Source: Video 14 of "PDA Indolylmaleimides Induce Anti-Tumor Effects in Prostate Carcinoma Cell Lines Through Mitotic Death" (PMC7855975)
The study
The authors expose two human prostate carcinoma lines (PC-3, LNCaP) and one canine line (CT1258) to the synthetic indolylmaleimides PDA-66 or PDA-377, or to the solvent DMSO as control, and compare how the cells respond.

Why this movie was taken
It is one of a set of time-lapse movies of living cells in 96-well plates, seeded at 10,000 per well and treated after about 24 h. The exact condition is unsure: the article describes 15 movies (three lines; control, 5 and 10 µM of each compound), whose likely order suggests CT1258 with 5 µM PDA-377, but a longer supplementary list gives number 14 as LNCaP with 5 µM PDA-66. No label in the frames settles this. Single panel, greyscale transmitted light, no fluorescent marker. One image every 15 min for 72 h; printed clock (days:hours:minutes:seconds) top right; scale bar 250 µm bottom right.

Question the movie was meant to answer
Do the number, shape, attachment, arrangement, division or survival of the cells change over 72 h in this condition, and if so, when?

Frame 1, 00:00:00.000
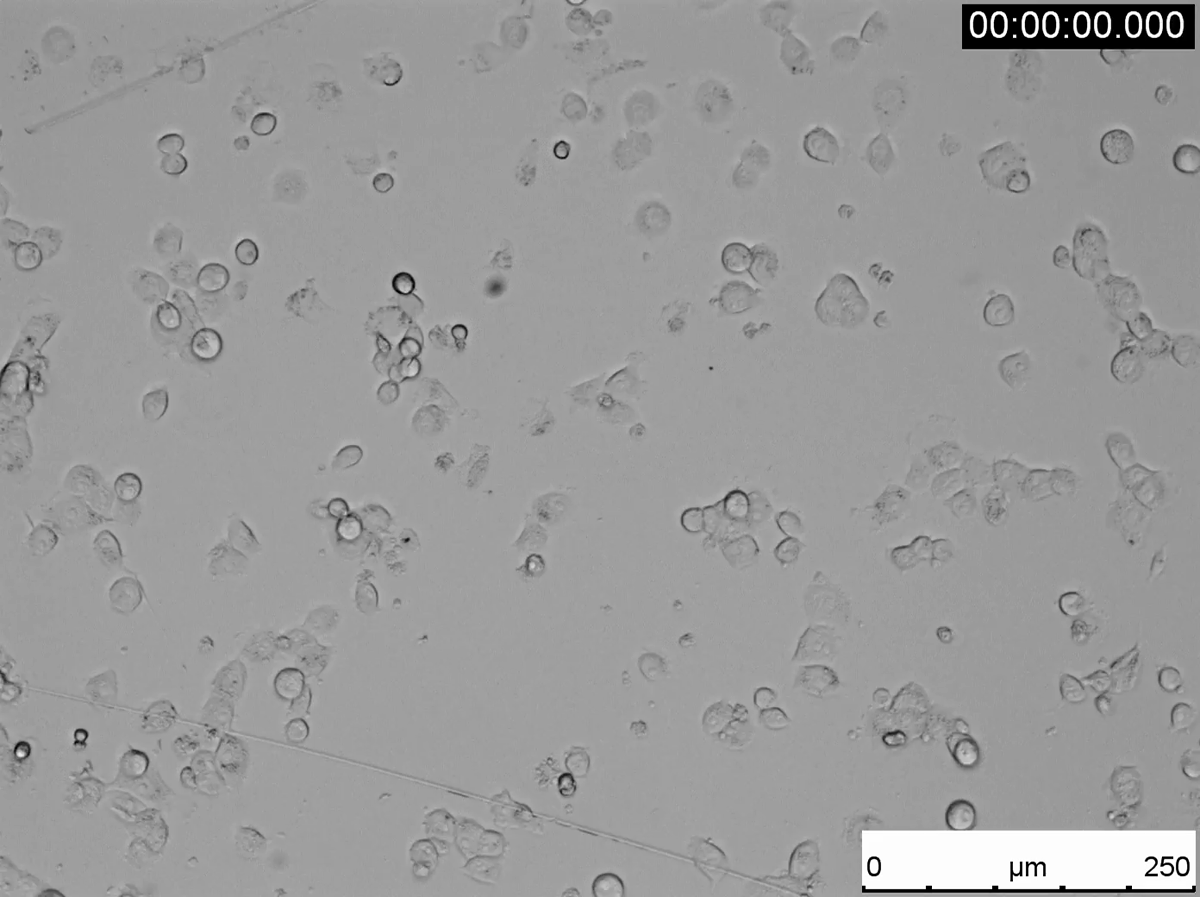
These are prostate carcinoma cells, epithelial in origin, about a day after seeding on plastic. Such cells normally grip the surface through integrin adhesions, spread on an actin cytoskeleton, and bind neighbours through cadherin junctions to grow as islands. They round up to divide, then flatten again. The compound, an indolylmaleimide, belongs to a family designed as kinase inhibitors. PDA-66 was made as an analogue of a GSK-3β inhibitor but hardly inhibits that enzyme in a direct assay; in human neural progenitors it blocks microtubule polymerisation and arrests mitosis (PMC3922486). Mitosis, attachment and survival are therefore all plausible targets here. Whether these cells are the canine CT1258 or human LNCaP line is unresolved.

At the start, the population is sparse and incompletely spread. Some cells lie flat and thin, often joined in short chains or small islands, while a few extend fine processes. Many others are round with sharp, refractile edges, perched beside or on top of attached neighbours. Roundness alone cannot separate late attachment, mitosis and detachment, and I see no clear metaphase plate. Small, dark or granular, shrunken bodies suggest that some cells were already dead or dying, probably partly from seeding stress. Because this damage exists at time zero, it cannot by itself be credited to the drug; bare plastic leaves ample room for growth.

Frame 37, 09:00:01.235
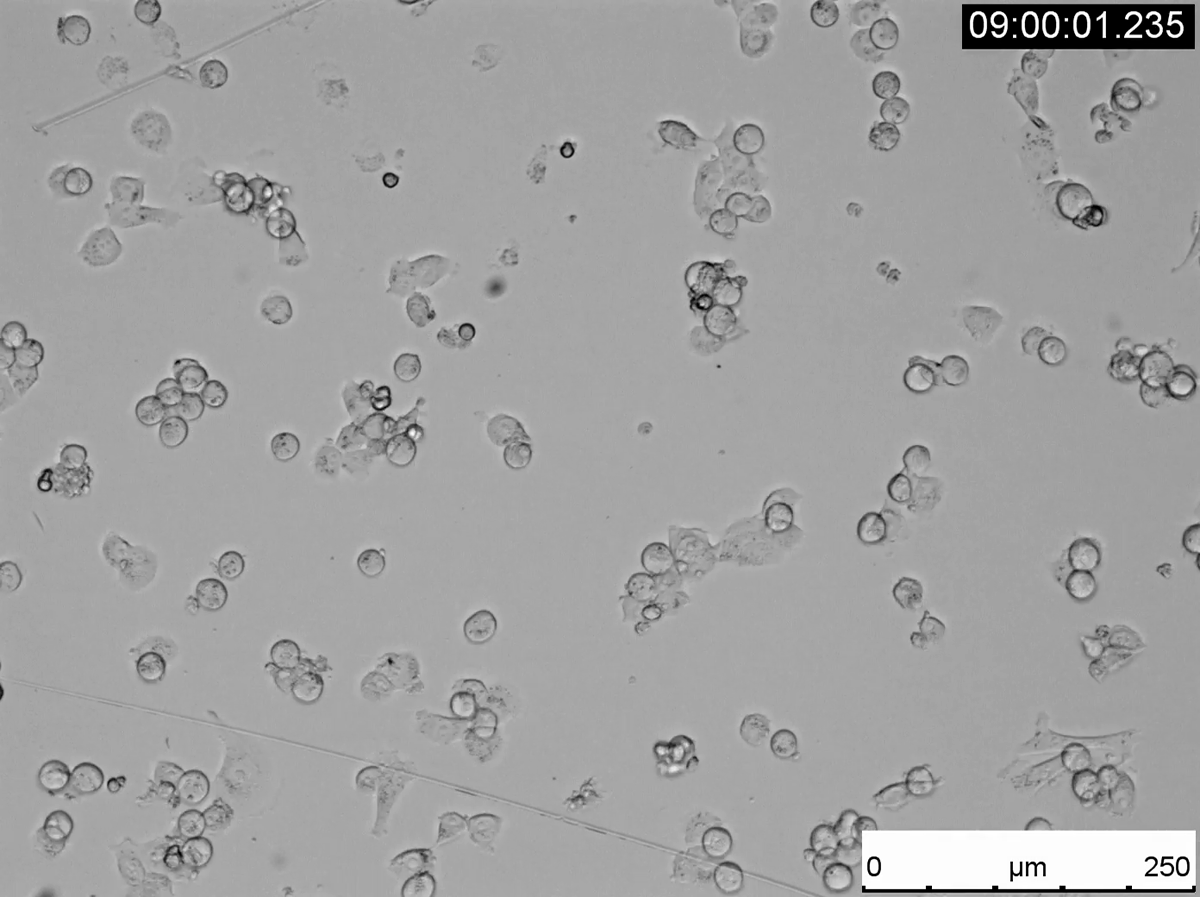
The cells are shifting from spread and crawling to round, and most of those that round are staying round. Through about three hours many still lie flat and change places, so attachment and motility work at first, but sharp-edged spheres are being added steadily and by four and a half hours sit singly, in pairs and in clusters. One flat cell left of centre becomes a sphere between 4 and 4.5 hours beside an already round one; both stay round, in place and undivided to nine hours. Normal mitotic rounding usually lasts around an hour, so I suspect cells entering mitosis one by one are held there by a spindle checkpoint, as expected if microtubules are disturbed. No chromosomes are resolved, so weakened adhesion could also explain it; persistent flat cells argue against a uniform loss of grip.

The hold can already be escaped. A nearby sphere, round from at least 3.5 to 7.25 hours, erupts into blebs at 7.5 as a crawling cell reaches it, yet by 8.5 hours is one thin, flat disc. Exit from mitosis without division (slippage) fits, with blebs from cortical contraction, not death.

Elsewhere a few cells have become knobbly and fragmented, which may be apoptosis. Without a control, attributing any of this to the drug remains tentative.

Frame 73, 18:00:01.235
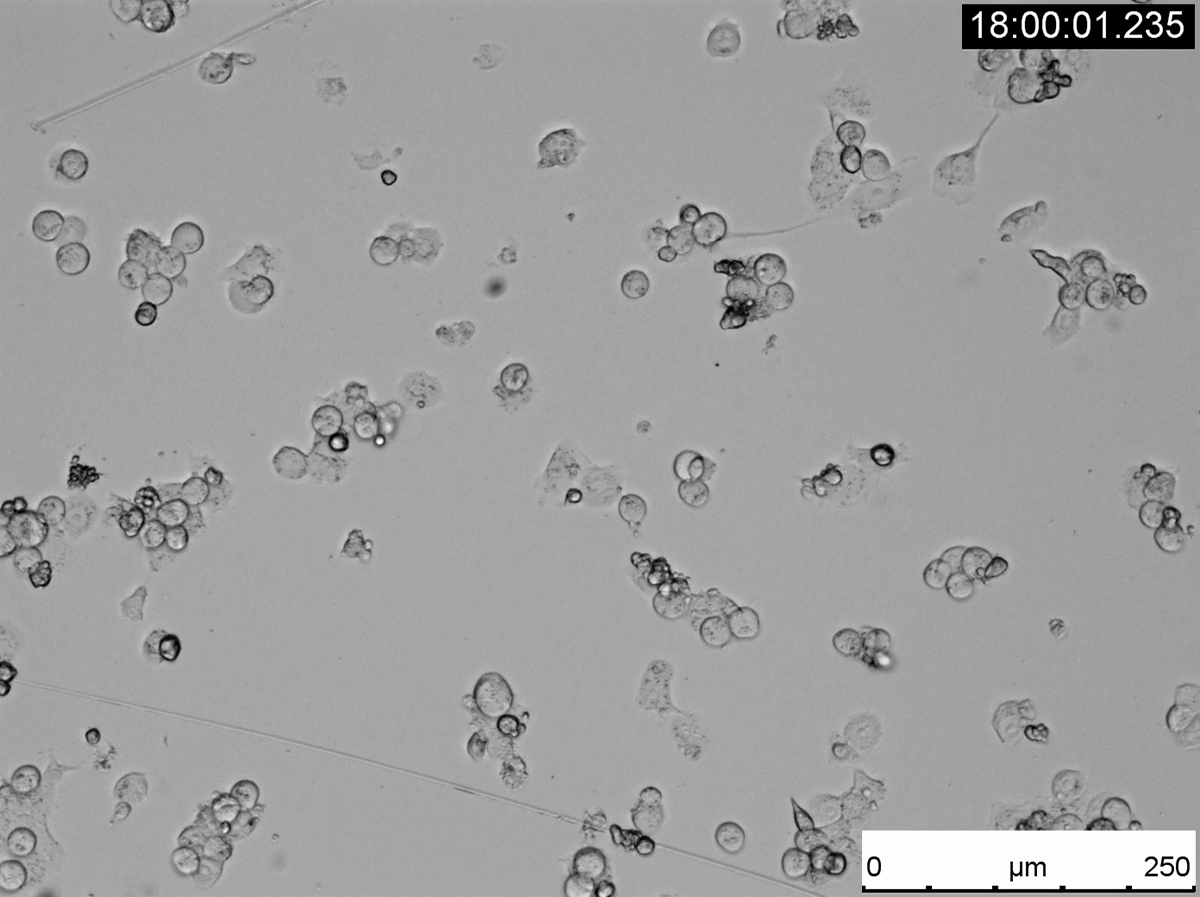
The population is now losing cells from its rounded pool, one by one. A smooth sphere perched on a flat, granular neighbour stays there from 12 to 16.5 hours without dividing or respreading, then is a shrunken, knobbly body by 18 hours. Long rounding followed by abrupt collapse fits apoptosis after a stalled mitosis, although loss of anchorage (anoikis) could look similar, and no chromosomes are resolved to decide. Deaths are unsynchronised: dark, crumpled remnants accumulate among still-smooth cells, as expected if cells reach the vulnerable stage at different times.

Survivors are gathering into fewer, tighter clumps with barer plastic between them. Cell–cell adhesion probably holds these clumps together, and dead fragments stay stuck to them. A minority still adheres and moves: a few cells spread flat, and one near the upper clusters trails a long, thin process, probably a tail left during migration. The cytoskeleton is therefore not disabled in every cell. I see no clear expansion of the population.

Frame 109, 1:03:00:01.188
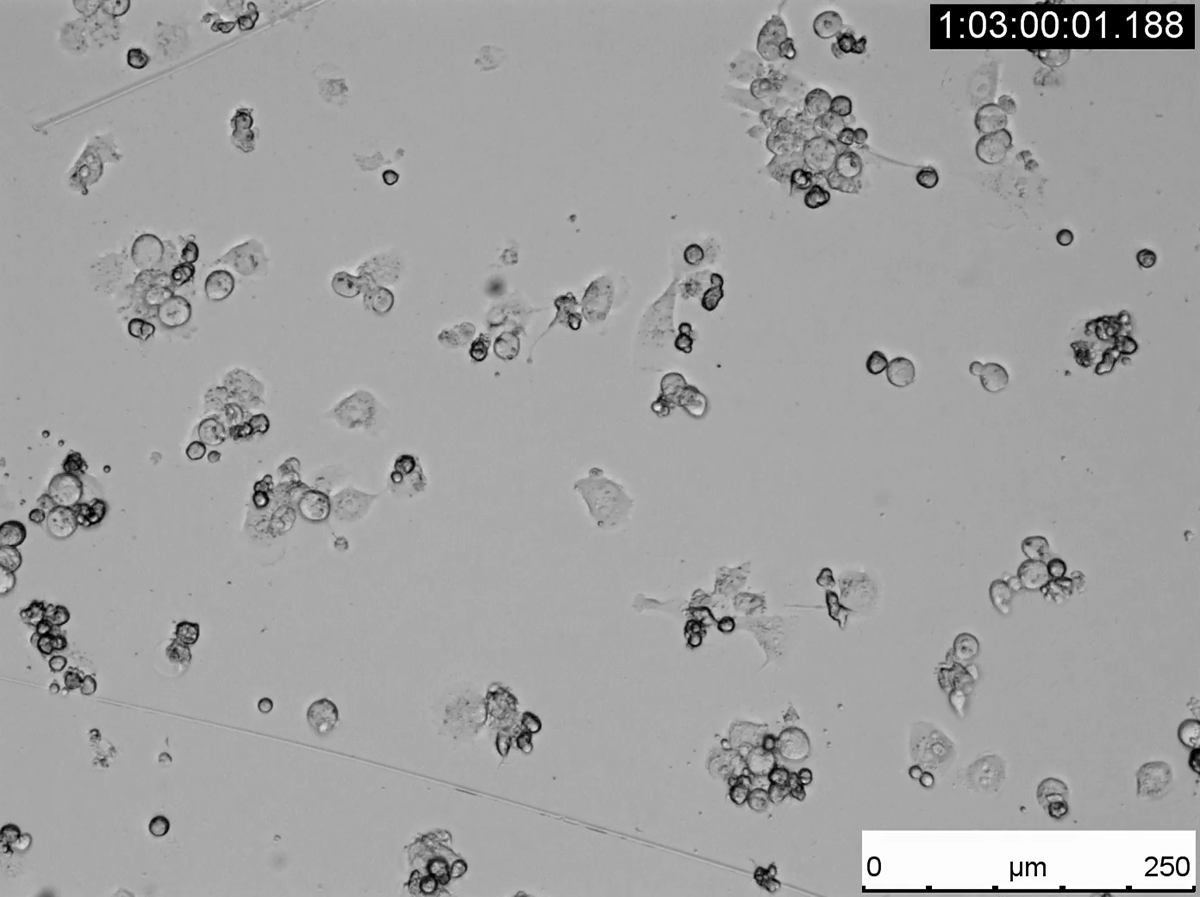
Cells are still entering the rounded state one at a time while others die, and the remaining adhesive cells draw the clusters together. One spread cell with a dark dead body stuck to it stays flat and mobile until 26.5 hours, then is a smooth sphere 15 minutes later, the dead body still attached. A second, at lower left, crawls in flat and rounds just as fast at about 24.5 hours. Their rounding is therefore a new event, not failed attachment, and fits late entry into a stalled mitosis, although sudden loss of grip remains possible. A nearby isolated sphere stays round from 19.5 to 24 hours, then carries a small side lobe that persists to 27 hours. I read this as a bleb or unequal division, not clean cytokinesis.

Dark, shrunken bodies are more numerous and more widespread, so deaths remain staggered. Separate groups near the top merge into one large clump, with flat cells stretching between them along the way; actin-driven traction and cell–cell adhesion probably pull them together. Flat cells persist, perhaps not yet rounded or respread without dividing, and the population still shows no clear expansion.

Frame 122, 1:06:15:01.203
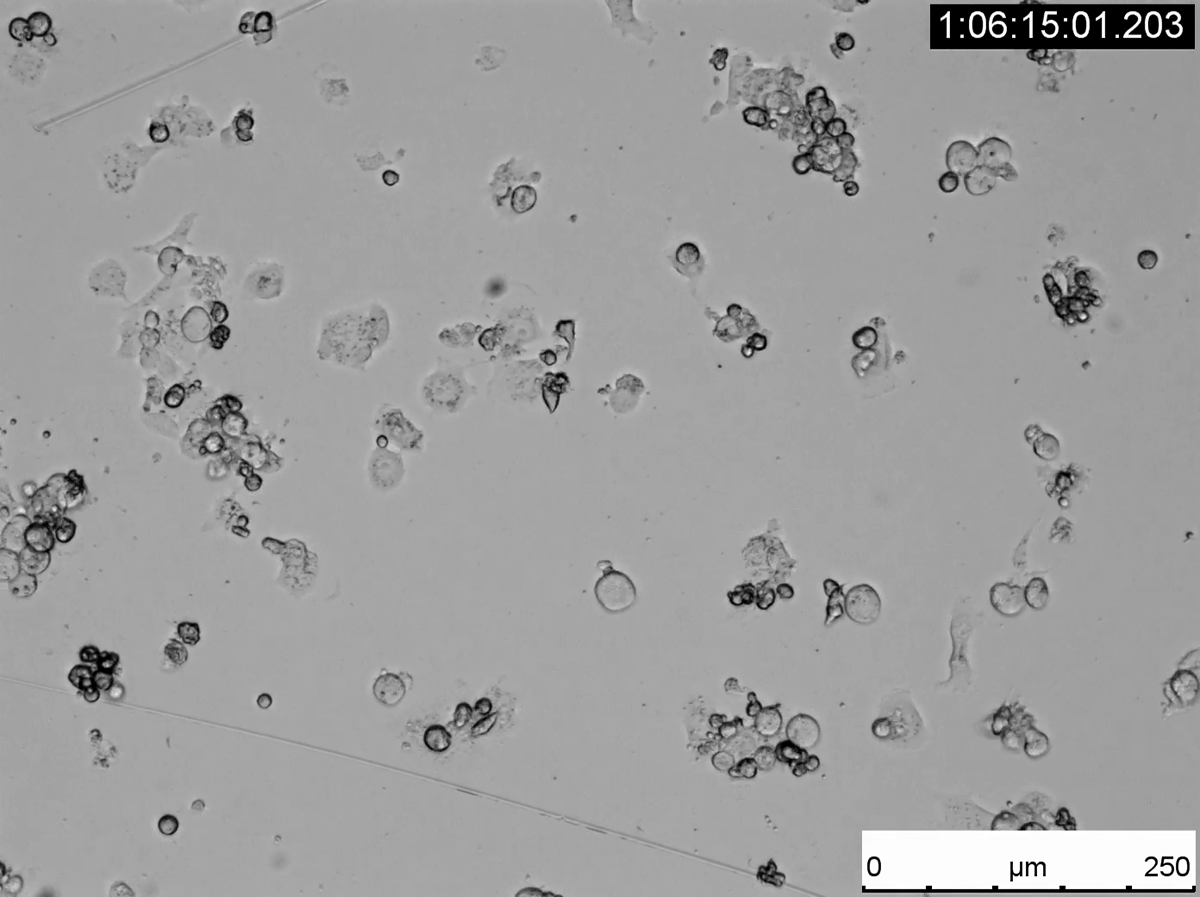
Rounding is still recruiting spread cells, and for some it is short and reversible. One isolated flat cell stays spread past 28 hours, is a sphere by 28.5 hours, and is still undivided at 30.25 hours; a second, with a dark body beside it, rounds by 29.75 hours. Such fast rounding fits mitotic entry, or sudden release of adhesions. Conversely, the cell that rounded beside its dark body just before 27 hours holds its sphere for only about two hours: its edge turns ragged at 29 hours, it throws out a flat process at 29.25 and is lobed by 29.5, before an arriving flat cell covers it. Another sphere, left of centre and tethered to a broad neighbour until 29.75 hours, is flat half an hour later. I see no clean division in either, so mitotic slippage (leaving mitosis undivided) is possible, as is recovered grip.

Two clusters left of centre fuse, while one spread cell crawls out the far side, so adhesion and traction compete. Smooth spheres in the big upper clump give way to dark, compact bodies, indicating continued death without visible expansion.

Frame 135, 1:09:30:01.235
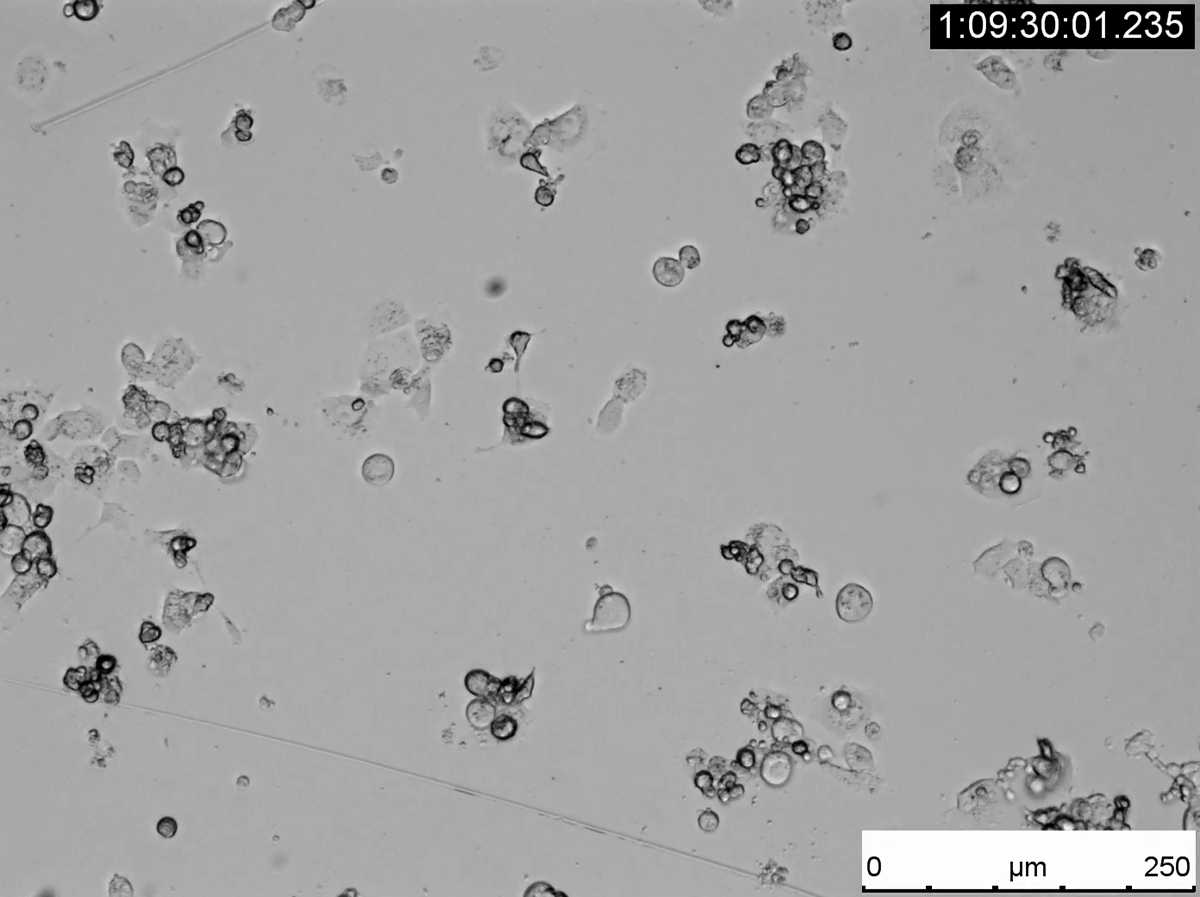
Prolonged rounding is ending in very different outcomes, and the clearest one here is escape. Three large smooth spheres in the upper right group turn into a knobbly, blebbing mass by 30.75 hours, yet shrinkage and death do not follow. One flat cell crawls out of the mass from 31 hours, probably one of the three, and is a sphere again by 32.25. The rest flattens from about 32 hours into a very broad, thin sheet. The blebbing therefore probably marked cortical contraction during mitotic exit, followed by renewed integrin adhesion. A pale seam crosses the sheet by 33.5 hours, so it is more likely two or more overlapping cells than one fused giant. I see no daughters pinch apart, so slippage or failed cytokinesis is plausible, but nuclei are unresolved.

New cells still enter the rounded state: a flat cell left of centre becomes a sphere between 32.5 and 33 hours. Another large sphere to the right of centre stays round and undivided throughout.

Motility remains strong; one spread cell carries an attached sphere roughly 140 µm, and left-hand cells draw into fewer groups.

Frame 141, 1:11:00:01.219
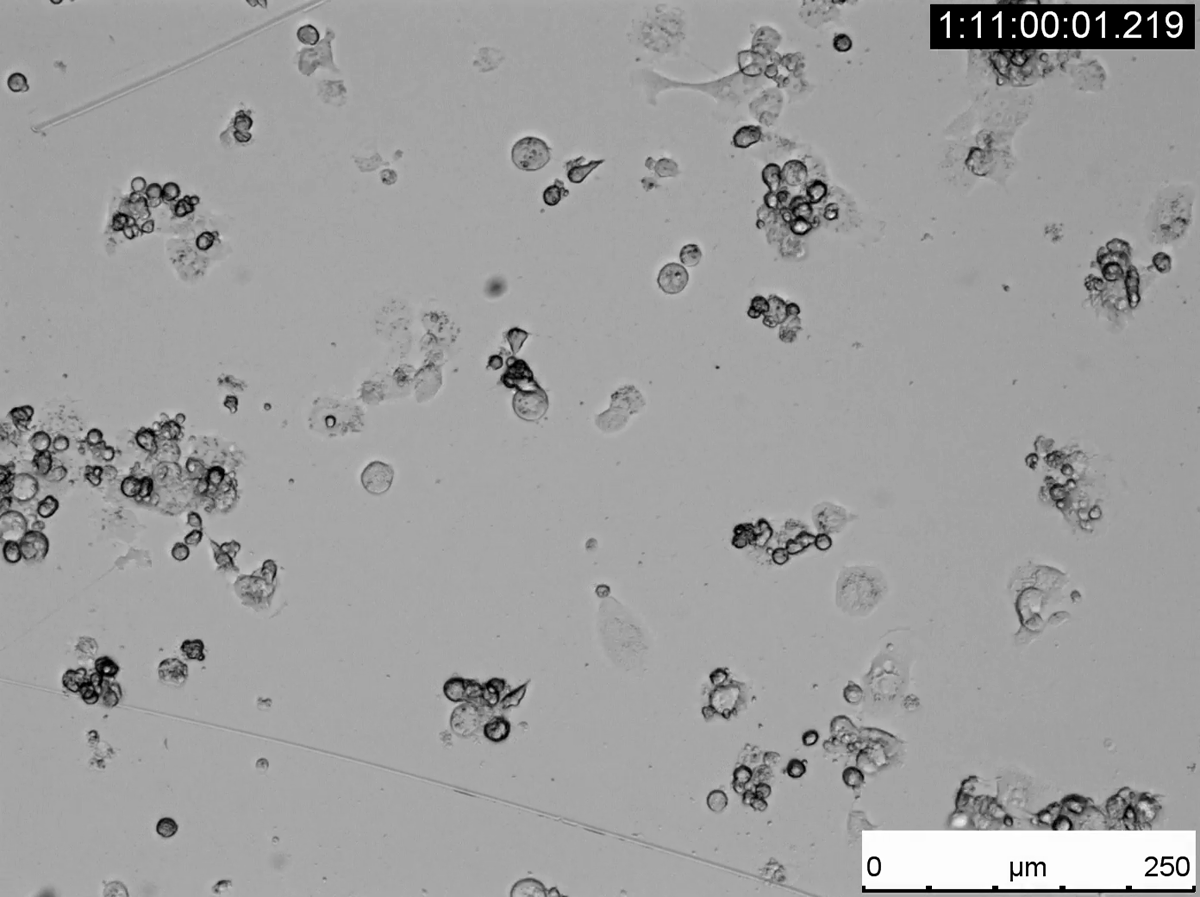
Cells are entering and leaving the rounded state side by side, and the two clearest exits are again respreading rather than death. The large sphere right of centre, round throughout the last interval, loses its sharp edge from about 34.25 hours and is a flat, granular disc by 35 hours. A second sphere, below centre, tries something more: it buds at its edge from 33.5 hours, and at 34 hours is constricted into a curved main body and a smaller lobe, nearly pinched off. Fifteen minutes later the two are one elongated cell with a waist, and by 34.5 hours a broad teardrop, a small dark body still at its tip. A misplaced cytokinetic furrow that regressed fits this, as does cortical contraction during slippage; no chromosomes are resolved to decide.

Meanwhile a flat cell at upper centre rounds by about 33.75 hours and stays a sphere, and another rounds beneath the small dark central cluster by 34.25 hours. Isolated spheres elsewhere remain round, so the length of the hold differs between cells.

Motility persists: the first rounding cell's spread neighbour probably crawls about 100 µm to the upper clump. Two left-hand groups, joined by a thin strand, draw together as it shortens, suggesting tension between them.

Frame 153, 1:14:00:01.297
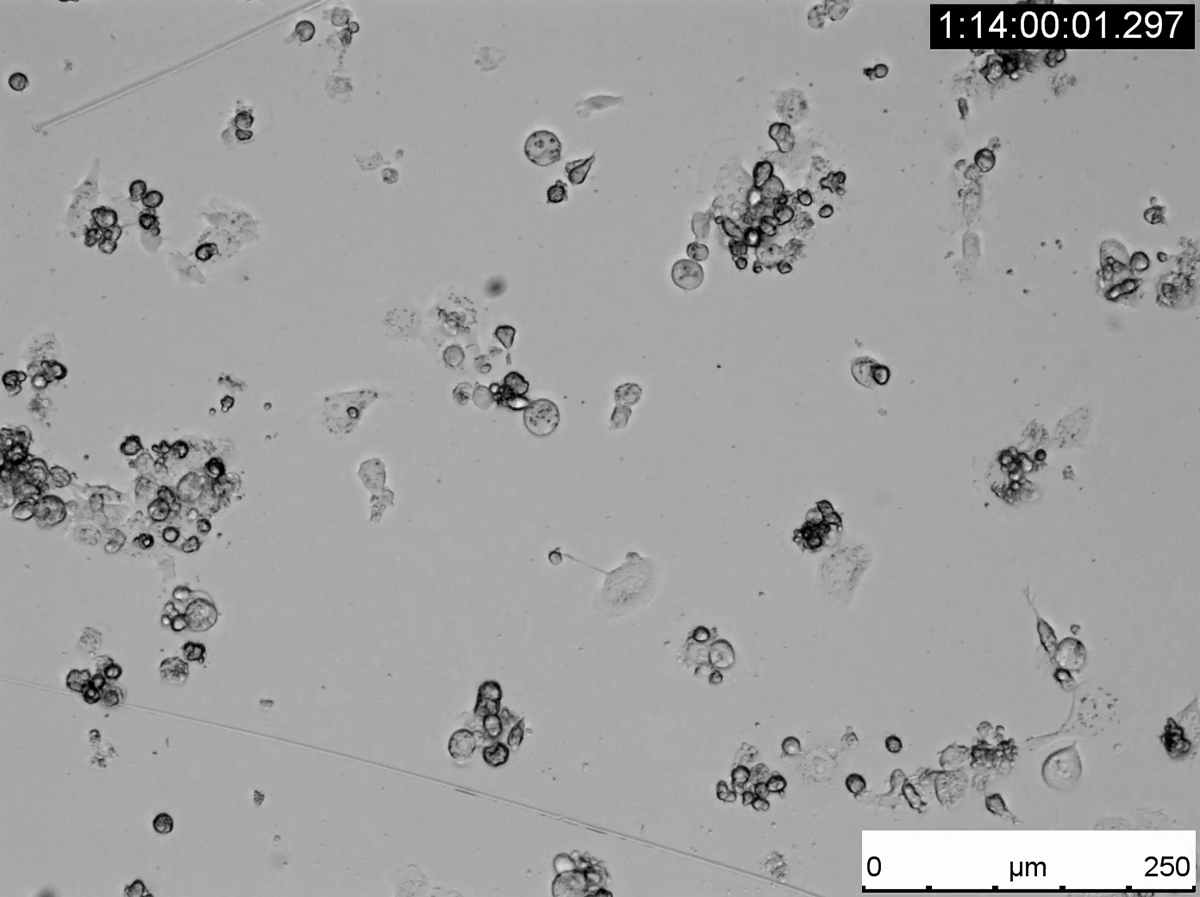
The cells that left rounding alive are now behaving as working, adhesive cells, which makes respreading look more than a brief pause before death. The granular disc right of centre is still flat at 38 hours, and the teardrop cell crawls away, trailing its small dark body on a thin strand, probably a stretched membrane tether. Actin-driven motility is clearly intact in some cells: one carries a sharp-edged body out of the right-central group and covers roughly 90 µm in the last half hour, leaving a compact ball of dark, probably dead bodies.

Traction also reshapes groups both ways. Spread cells pull the upper-left cluster in two from about 36 hours, while a small satellite joins the large upper clump.

Other cells remain held: two large central spheres stay undivided throughout. The isolated sphere left of centre, round until 37.5 hours, is suddenly lobed and granular at 37.75 and still two-lobed at 38; blebbing death, mitotic exit or unequal division are all possible. I see no clean division or population growth.

